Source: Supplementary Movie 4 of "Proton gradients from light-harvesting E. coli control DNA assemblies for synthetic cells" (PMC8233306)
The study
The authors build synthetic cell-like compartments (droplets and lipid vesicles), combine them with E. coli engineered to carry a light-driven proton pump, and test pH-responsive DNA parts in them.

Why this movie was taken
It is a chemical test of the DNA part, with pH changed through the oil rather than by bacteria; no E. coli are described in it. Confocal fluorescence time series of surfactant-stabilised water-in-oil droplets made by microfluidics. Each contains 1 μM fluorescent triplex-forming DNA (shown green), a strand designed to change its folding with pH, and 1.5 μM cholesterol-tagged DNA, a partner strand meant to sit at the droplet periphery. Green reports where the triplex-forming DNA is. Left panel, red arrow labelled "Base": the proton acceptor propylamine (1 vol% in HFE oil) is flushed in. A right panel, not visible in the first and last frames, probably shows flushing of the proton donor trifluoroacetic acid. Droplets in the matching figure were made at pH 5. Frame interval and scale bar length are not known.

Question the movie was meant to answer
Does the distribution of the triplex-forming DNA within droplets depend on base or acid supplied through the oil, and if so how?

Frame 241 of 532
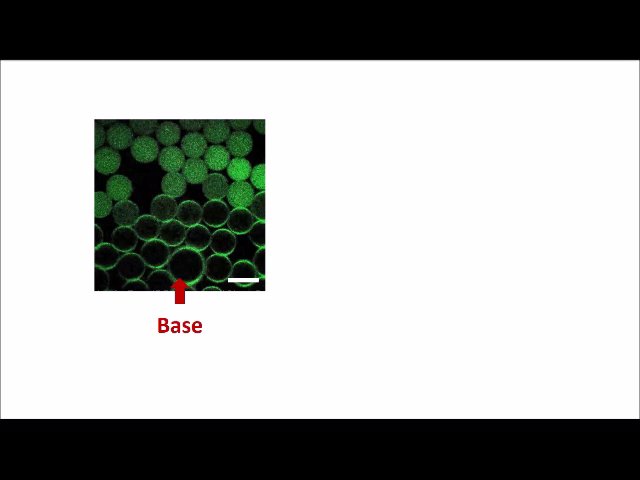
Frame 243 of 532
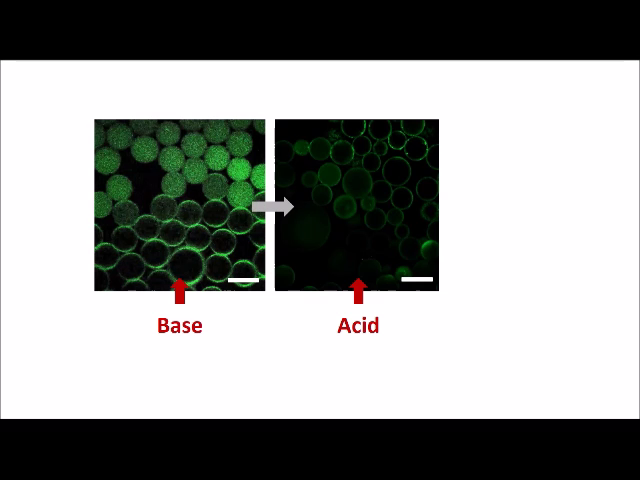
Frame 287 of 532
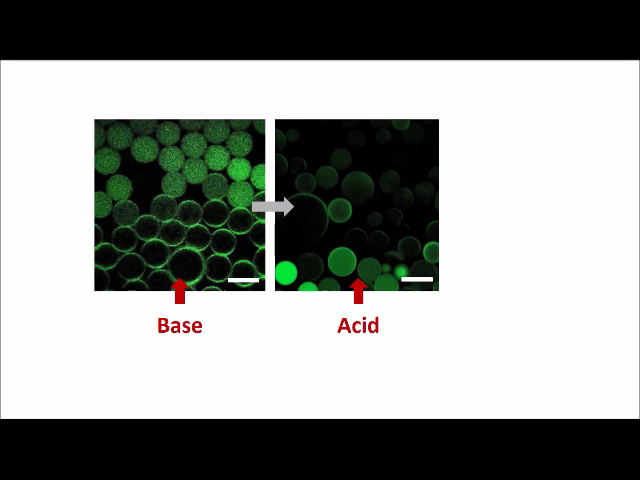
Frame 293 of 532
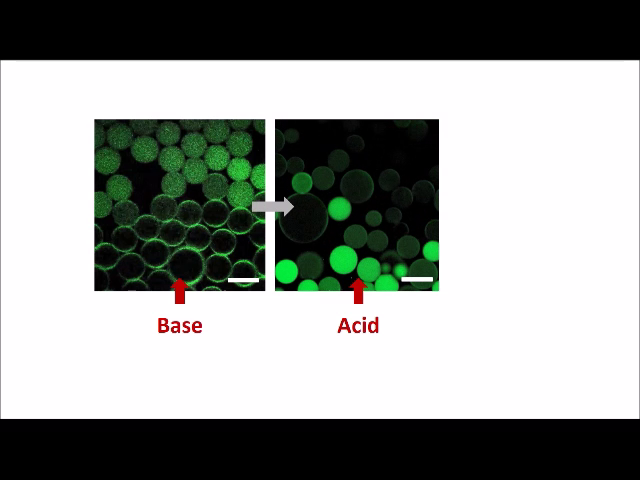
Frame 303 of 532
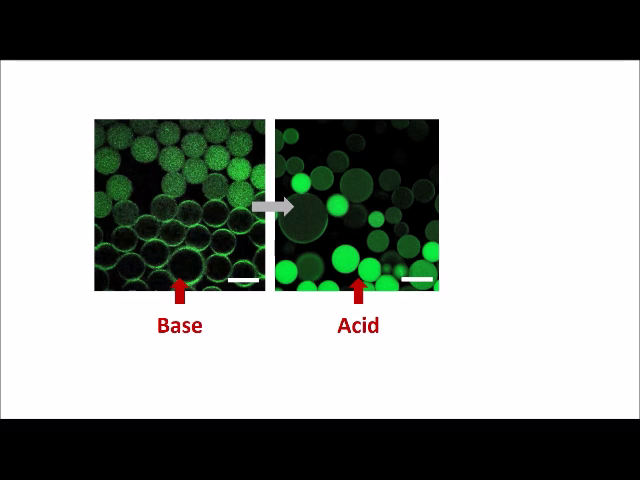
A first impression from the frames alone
Under acid, rim and lumen brighten together before the rim is lost, so attached DNA may go dark and recover before release. Frames show several droplets passing through the same order: faint outline, then a brighter rim with lumen signal, then an even bright fill. The droplet above the inlet has rim plus glow at 282-287 and is nearly uniform by 288-293. The droplet touching the largest one has a strong rim at 288 and none at 293. If release alone lit the lumen, the rim should only fade. Inference: many triplex-forming strands were still attached but weakly emitting when rims faded, emission recovered while some were bound, and release came afterwards. The early fading of rims would then be partly loss of emission rather than detachment, which changes the reading of the acid half. It also argues against release from a quenching partner as the only cause of brightening.

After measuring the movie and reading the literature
Acid brightens edge-bound DNA in some droplets
In 2 clear and 2 weaker cases out of 23 droplets reached by acid, fluorescent DNA at the droplet edge brightened together with the DNA inside before the edge signal vanished, so brightness alone is a poor guide to how much DNA has let go; other droplets lost their edge signal without brightening first.

What cannot be tested comes first: there is one acid run, no pH-insensitive label and no z-stack, so the cause stays inferred.

In this movie a pH-switchable DNA strand sits at the edge of water droplets in base and is released into the interior by acid. The first reader saw edge and interior brighten together before the edge was lost. I separated edge from interior light by fitting each droplet as a blurred disc plus a thin ring, after checking that the fit recovers known mixtures, and then counted 23 droplets. Four show a joint rise followed by loss of at least half the edge signal; these are the four the reader named, and only two are clear. In the droplet touching the largest one, edge signal went 108, 306, 30 and interior 32, 75, 177 at frames 284, 288, 291. The right-edge droplet did the same (edge 156, 314, 7). The droplet above the inlet is weaker, and the fourth is equivocal because its rim rises after most of its attached share had gone.

For the two clear droplets, release alone cannot explain the data: one compartment should gain what the other loses, as happens in the base half in 3 of 3 usable droplets. Light per strand must have risen while about half the signal was still at the edge. Ring thickness and outer edge hold steady in that window, which argues against focus or a spreading front of free DNA.

The sequence is not general. Sixteen of 23 show no joint rise. Several lose the rim while the interior fills, or fill with little rim, which simple release with some brightening would give. Three more brighten at the rim and have not lost it by the end.

The earlier fading is partly a fall in total signal in 3 of 3 ringed droplets tracked, but release overlaps it in two, droplets drift, and none of the three was followed on to recovery. So the full chain of dark, recovery, release is not shown in any one droplet.

The paper already attributes stronger fluorescence after acid to a pH-sensitive dye, shows end states only, and plots attachment persisting near pH 6. The same group's earlier study read detachment from interior intensity. What is left as new is modest: in two droplets attached DNA visibly brightens before it leaves, a caution for reading interior brightness as release. Dye identity is also uncertain (488 nm legend, 633 nm figure).

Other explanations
1. Droplets moving through focus: about 15% for B and C, higher for A's start, D, E, G, O and the early fade. For: droplets drift, E goes from a blurred cap to a crisp ring, B's radius goes 11.5 to 12.5 px over 280-286. Against, for 284-288 in B and C: steady ring width and outer edge, lumen rising too.
2. Free DNA brightening next to the interface as acid enters from the oil: about 10%. For: slight inward slope in B and C at 288-289. Against: the band is as thin as a base-state rim and the lumen is otherwise flat.
3. Crowding self-quenching at the rim, relieved by partial release: about 10%. For: total signal falls on attachment in the base half (u 167 to 83, w 167 to 91, x 104-119 to 84). Against: b hardly changes while Q doubles or more in B and C. My density estimate (about 18 nm spacing) assumes a 15 um radius that I could not measure.
4. Release from a quenching partner as the only cause: under 10% for B and C, where rims should only fade; droplets N, J, M and I are compatible with it.
5. Rebinding of lumen DNA: under 5%; lumen would fall.
6. Lumen bleed or display scaling: under 5%; bleed is fitted out, and a global rescale cannot brighten B and C while J stays at Q 65-77 over 282-289.

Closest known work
Nearest: PMC8053122 (opened in part). Same DNA pair in droplets, same group; caged protons acidify from pH 8 to below 5 and Cy5 strand detaches within about 50 s; lumen intensity over time is used as the detachment read-out. In passages read, no rim transient or emission correction; its Video S5 and supplement were not available. Differs: acid made inside by light, not flushed through oil.
PMC8233306 (source, opened): same data; attributes TFA brightening to dye pH response. Left as new: only the time order in B and C (attached signal brightens before loss) and the fall in total signal beforehand.
PMC7545199 (opened in part): Cy3/Cy5 lifetime lengthens at droplet periphery; no acid step.
PMC2823659 (abstract only): FAM emission falls in acid, a known dye confound, opposite sign to the bright phase.
PMC9428881, PMC3893224 (abstracts only): sequence dependence of Cy dyes, no pH step.

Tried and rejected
First automatic fit let radius and blur float widely and gave spurious rims in saturated droplets; replaced by median profiles with tighter bounds and tested on synthetic droplets. Raw peak-minus-lumen is not lumen-corrected but shows the same rise and loss in B and C. Claim of a general sequence rejected after the census: 16 of 23 droplets show no joint rise. Tracking slipped for I after 293, base droplet v, and early P (before 266) and S (before 268); not used. K is shallow or off-focus. Base filled control y drifts to b 0.12 when touching neighbours, so b below about 0.12 is not read as real rim. Frames 242-260 are one dim still and display level jumps at 261; no comparison crosses it.

